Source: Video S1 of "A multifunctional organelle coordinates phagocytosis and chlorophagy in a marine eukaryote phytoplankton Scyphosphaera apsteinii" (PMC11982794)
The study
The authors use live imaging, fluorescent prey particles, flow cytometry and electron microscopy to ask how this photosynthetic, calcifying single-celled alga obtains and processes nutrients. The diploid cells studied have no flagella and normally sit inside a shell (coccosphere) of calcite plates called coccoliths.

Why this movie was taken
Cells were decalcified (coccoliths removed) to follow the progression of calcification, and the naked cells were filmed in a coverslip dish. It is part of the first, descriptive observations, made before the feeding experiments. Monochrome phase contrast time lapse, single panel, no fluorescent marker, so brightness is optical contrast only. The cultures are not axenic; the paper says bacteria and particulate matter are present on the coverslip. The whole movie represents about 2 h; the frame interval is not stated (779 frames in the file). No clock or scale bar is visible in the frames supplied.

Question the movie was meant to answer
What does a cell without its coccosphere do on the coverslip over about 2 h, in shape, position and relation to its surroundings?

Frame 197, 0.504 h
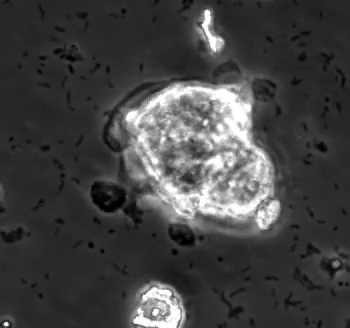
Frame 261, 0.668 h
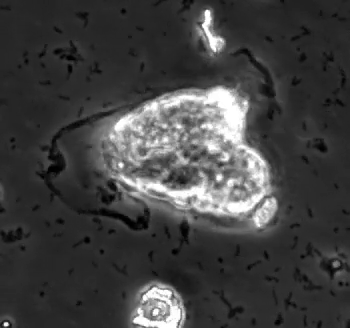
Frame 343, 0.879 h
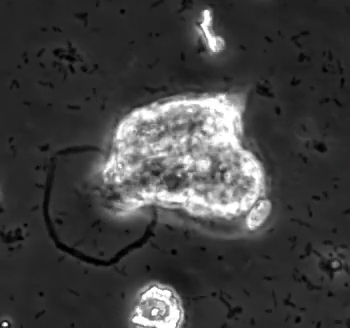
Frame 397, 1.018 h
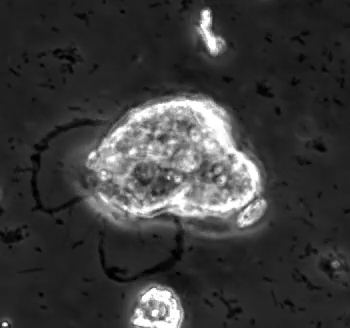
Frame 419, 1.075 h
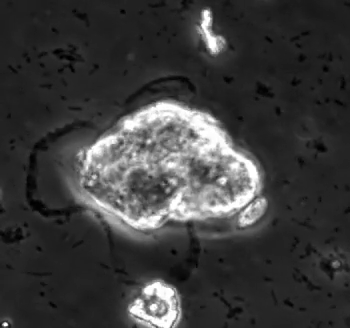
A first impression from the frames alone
A covered bacterial clump is exposed once, then disappears into a condensing pseudopod and is not exposed again. Seen: a lobe covers the clump by 0.50 h and reveals it in place by about 0.56 h. The flank sheet then condenses over it by 0.77 h, dark granular material stays at the new lobe's base, and the thick body covers the site by about 1.00 h. Inference: this is the movie's best candidate for phagocytosis, with sheet condensation as the gathering step. Overrunning, with the clump flattened or hidden under the cell, fits equally well.

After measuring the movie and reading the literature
Bacterial clump hidden under algal sheet; eating unproven
A clump of bacteria stuck to the glass stayed in place through one collapse of a shell-less alga's thin sheet, became hard to recognise during a second collapse, and then lay under the cell, so the film cannot tell eating from crawling over.

The deciding tests cannot be run here: the movie has no inside/outside label and no depth, and the site is never bared again. What follows is one clump, one cell, one movie.

A naked Scyphosphaera apsteinii cell spreads thin, dark-edged sheets over glass that carries bacteria. A clump beside its left flank lies openly until about frame 99. The sheet edge crosses it and it is then visible through the sheet, unmoved to within a pixel, at frames 133-157. A lobe covers it and condenses to a knob at 195-199. It reappears at the same spot by 0.53-0.66 h, still inside the sheet outline. So the first reader's 'exposed once' is wrong: the clump was seen through the sheet. More important, this first collapse hid the clump completely and then gave it back. Spreading over bacteria, or condensing on them, does not by itself pick them up.

A second collapse follows at frames 277-307. Similarity to the original clump falls at frame 285 (0.73 h), and dark texture at the site afterwards shifts by several pixels between samples where the clump had been still. This leans towards loosening or gathering. Other measurements go the other way. In 4 of 13 sampled frames after 285, the visible part of the spot still resembles the clump more than shifted controls do, most clearly at 357. The moving granules are weak matches and may be the cell's own contents. The body covers the site by frame 391 and mostly covers it to the end, so 'not exposed again' says nothing about uptake. Swept ground shows more turnover of bacterial blobs but no net loss, and that count includes retraction fibres. A smaller particle at a collapsing lobe's margin stayed in place through that collapse.

Seen, then: covering without displacement, one collapse that returned the clump, and one after which its shape was mostly unrecognisable. Untested: ingestion, and any role of collapse in it. Overrunning and masking is the more likely reading, at about 65%; uptake of part of the clump remains possible, at about 30%.

The authors already state that the cell in this movie 'appears to ingest bacteria'. They show its first frame, prove bacterial uptake with labelled prey in other cells, favour filopodia and leave the mechanism open. Outside the paper, the closest work opened measures clearance of glass-attached bacteria with internal confirmation, which is what this event lacks. The interest is low. Two-colour labelling of attached bacteria through several collapses would decide.

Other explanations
1. Phagocytosis of at least part of the clump at the second collapse (about 30%). For: fluorescence in the paper proves that the species ingests bacteria, with about 14% of cells positive at 1 h (read from Fig. 5h); the shape fades at the collapse and granules then move at the lobe base. Against: the earlier collapse on the same clump did not take it; above-chance remnants at the spot; no track or vacuole; the granules may be cell contents.
2. Clump washed off or dispersed (about 5%). For: 3 of 15 blobs in a swept area persist against 50 of 80 in unswept areas. Against: no clump is seen leaving, and swept-area counts do not fall (12-13 early, 12-23 later, retraction fibres included). A smaller particle touched by a collapsing lobe margin near (43, 146) also stayed in place through that collapse (by eye, frames 61-373); it was only at the margin.
3. Drift, focus or splice as sole cause (under 3%): drift is small and the largest frame jump is at 371, after the fade. Phase halo is a partial contributor.

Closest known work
PMC11982794 (source; passages and figures opened) is nearest: same movie, already described as apparent ingestion, with uptake proved by fluorescence in other cells. Left as new: only the frame-by-frame sequence of one clump, which does not show uptake.
PMC3716708 (passages opened): phase-contrast 2 h time lapse of phagocytes clearing glass-attached staphylococci, with confocal confirmation. Same read-out; differs in mammalian cells, counts and an internal check.
PMC11117637 (passages opened): bead uptake by Gephyrocapsa huxleyi, more in the non-calcified strain. Same algal group; no sheets or live capture in the passages read.
PMC6427835 (abstract only, in search): filopodia and lamellipodia extend and retract to internalise myelin debris in microglia. Similar mechanism, unrelated cell.

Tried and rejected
Collapse as the step that removes the clump: 1 of 2 collapses left it in place, so the general claim is dropped.
Complete disappearance: masked correlation exceeds the shifted-position controls in 4 of 13 sampled frames after the second collapse, so I claim only loss of recognisable shape.
Late re-exposure: the site stays under the body or its skirt; marks at 757-779 are not above chance and neither rescue nor refute uptake.
Clearing of swept ground: higher blob turnover but no net loss, and counts include fibres and lobe edges.
Tracking controls: the far-left clump was unusable and the TL clump also lost correlation late, so late correlation alone is not evidence of removal.
Drift and duplicate or spliced frames: none explains the fade.

